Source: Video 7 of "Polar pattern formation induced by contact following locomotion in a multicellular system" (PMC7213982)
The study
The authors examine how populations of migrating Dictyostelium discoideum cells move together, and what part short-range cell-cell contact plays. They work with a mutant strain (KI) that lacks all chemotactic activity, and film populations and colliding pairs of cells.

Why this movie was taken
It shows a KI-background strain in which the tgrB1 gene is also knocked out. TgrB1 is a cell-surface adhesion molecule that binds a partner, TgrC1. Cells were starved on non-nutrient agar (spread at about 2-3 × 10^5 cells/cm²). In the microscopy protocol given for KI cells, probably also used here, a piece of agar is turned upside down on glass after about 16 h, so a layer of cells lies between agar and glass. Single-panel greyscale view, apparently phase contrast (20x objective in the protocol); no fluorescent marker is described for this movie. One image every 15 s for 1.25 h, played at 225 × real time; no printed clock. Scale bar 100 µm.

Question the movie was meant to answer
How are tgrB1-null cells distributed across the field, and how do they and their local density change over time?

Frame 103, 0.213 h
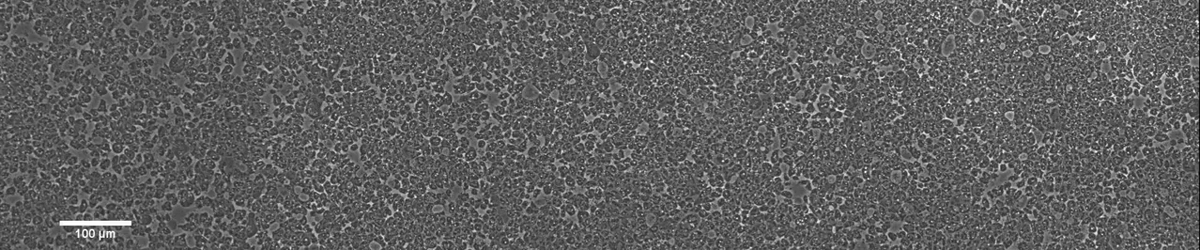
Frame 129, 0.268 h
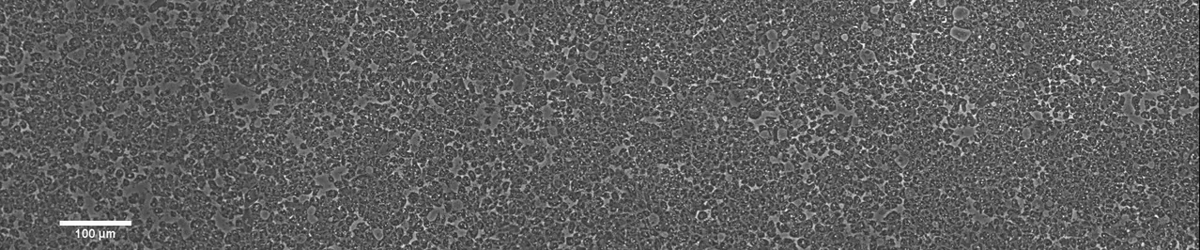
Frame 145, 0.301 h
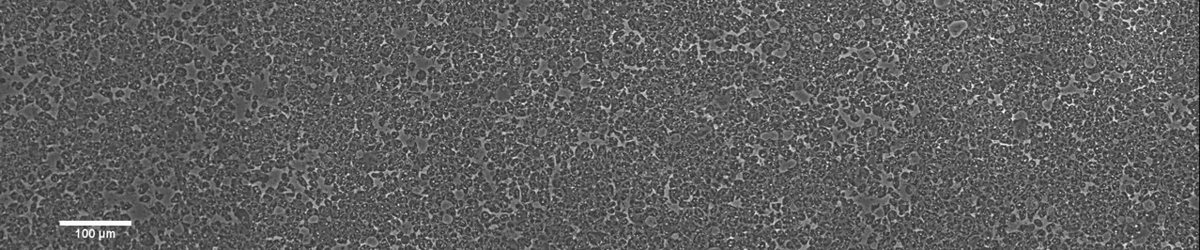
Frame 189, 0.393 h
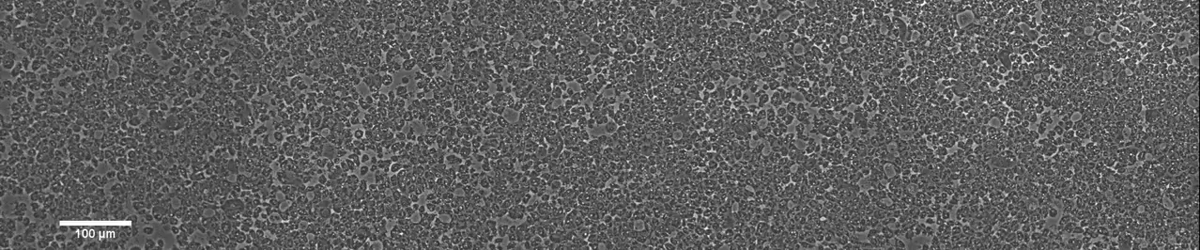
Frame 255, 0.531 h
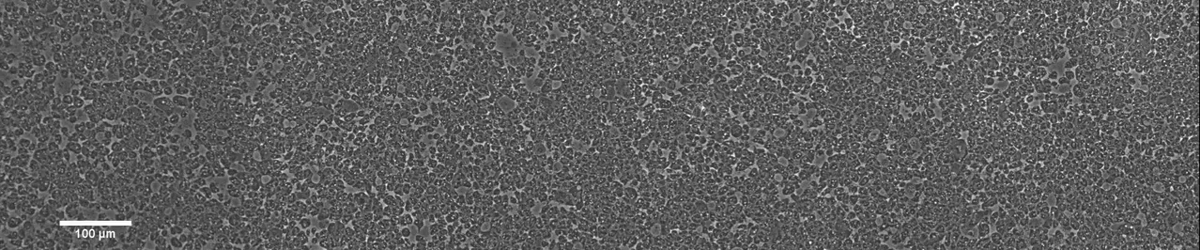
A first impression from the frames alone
A slightly tighter patch of tgrB1-null cells travels steadily for most of an hour without growing into a band. My notes record a patch with about 7-8% open space against 9-11% around it. It moves one way at about 10 µm/min, contains smooth dark bodies, and fades by about 0.95 h. The background predicts no collective travelling structure without chemotaxis and TgrB1. Ordinary cells inside showed little net drift, so this is probably a moving disturbance around one or a few persistent large cells (inference). The alternatives are a residual non-TgrB1 contact effect or an abortive band that cannot recruit neighbours. If giant cells can carry density locally, the strain separates moving density from amplifying it. The contrast is weak and hard to see in single frames.

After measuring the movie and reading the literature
One small drifting cell cluster in adhesion mutants
In the one close-up movie of amoebae lacking an adhesion protein, one slightly tighter patch drifted across the crowd for about 37 minutes, its cells moving weakly with it; why it did so is untested and chance is not ruled out.

What could not be tested comes first. There is one patch in one field, no second microscopic movie of this strain, and no label to identify large cells, so the cause is untested.

The movie shows a nearly confluent layer of KI cells that also lack TgrB1, used by the authors to show that bands do not form. The first reader saw one slightly tighter patch crossing the middle.

The patch is there. Searching the open-space map within the reported period for the most persistently crowded path picked it out unaided. It travels left and slightly up at about 9 µm/min for some 37 minutes, with a looser zone behind. None of 80 direction-symmetrised surrogates matched its straight track; one of 60 matched it when wandering paths were allowed. The looser zone behind is not unusual by chance.

Cell motion gives a second check. Optical flow, which recovered a known shift and read about 20 µm/min in a true KI band, shows cells in the patch drifting left at about 1.9 µm/min, while 45 parallel paths show none. The upward part was not detected. The drift is present in both halves of the period, and a scan of flow alone peaked at this place and direction. So the first reader's remark that ordinary cells show little drift needs changing: the bias is small, about a tenth of a band's.

Several results speak against a collective reading. Independent crawlers simulated without interaction reach nearly the same travelling flow (best 1.85 of 20 runs against 2.05), and relative to field noise all 20 score higher than the real movie. With the large body left out, the drift is only about two standard errors from zero. A chance bunch is a serious rival.

A large smooth body moves with the patch at about 10 µm/min, first behind its centre and later near it; its identity over time was partly judged by eye. Its area does not make the patch, since most of the deficit remains without it. Crowding lies ahead of it and not behind, as pushing would give, though a body trailing a crowded patch would look the same. On average, 57 other smooth detections lack such a halo, so this is no general property of large cells.

The nearest paper is the source itself: it reports no bands or density segregation, yet 10% of tgrB1-null cells still establishing contact following. This patch does not overturn that. Three author-response images remain unopened. Sparse labelling and a nuclear stain over several fields would decide.

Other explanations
1. Chance bunch of independent persistent crawlers beside one persistent large cell (~0.37). For: 20 simulated fields gave best travelling flow 1.40-1.85 against 2.05, and all 20 exceed the real score in SD units; 1 of 60 surrogates matched the wandering path; drift outside the body is only ~2 SE. Against: 0 of 80 straight-line surrogates; density and flow agree. The simulation had point cells, assumed speed and memory, and no large cell.
2. Only the area of smooth bodies (~0.05). Against: the exclusions in a check.
3. Stage drift, agar flow or illumination (~0.03). Against: global mean flow 0.02 and 0.15 µm/min; no drift ahead, behind or on parallel paths.
4. Large body pushes neighbours (inside the best reading, ~0.2). For: crowding ahead of it. Against: 57 other smooth detections (sites pooled over frames, some repeated or not large cells) show no deficit beyond ~28 µm on average.
5. Residual TgrB1-independent contact following (inside the best reading, ~0.25). For: the paper still counts 10% of tgrB1-null cells establishing CFL and shows a longer velocity memory. Against: no chains were tracked here.
6. Abortive KI-type band (<0.05). Against: KI bands travel at ~0.46-0.55 µm/s (27-33 µm/min), three times faster, with polar order 0.6-0.85.

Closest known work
PMC7213982 (opened) is nearest: same assay and strain; KI bands driven by contact following, and residual 10% CFL in tgrB1-null pairs. Left as new: one weak, slow, non-growing drifting patch in the dense tgrB1-null layer. PMC3725511 (passages read): soliton-like structures in KI-5 at ~20 µm/min, attributed to end-to-end adhesion; no tgrB1-null in those passages. PMC13710842 (searched for tgrB1 and giant, no match): KI spirals of travelling bands. PMC12824319 (passages read): giant Dictyostelium cells move and polarise; nothing on neighbours in those passages. PMC7075903 (abstract only): persistent uncoordinated motility in a dense epithelial sheet can by itself give correlated motion. Fujimori et al. 2019, cited for reduced CFL in tgrB1 mutants, was not found by search and not read.

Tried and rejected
Whole-field space-time correlation for a general travelling pattern: no clear ridge at +/-8.9 µm/min beyond noise, so the effect is local; the negative centre at 10-15 min is probably a detrending effect. Wandering-path surrogates: 1 of 60 as low as the real movie for low gap; the real high-gap path also lies near the top (0.0542; two surrogates higher). First flow comparison: -1.42 +/- 0.61 against a null reaching -1.98, not distinct, because null paths overlapped the patch and only 108 image pairs were used; redone with 165 pairs and the patch excluded. Noise-normalised flow score: below all 20 simulations. Upward drift matching the path: not detected. Whole-image displacement: peak at zero. Body area by thresholding failed.

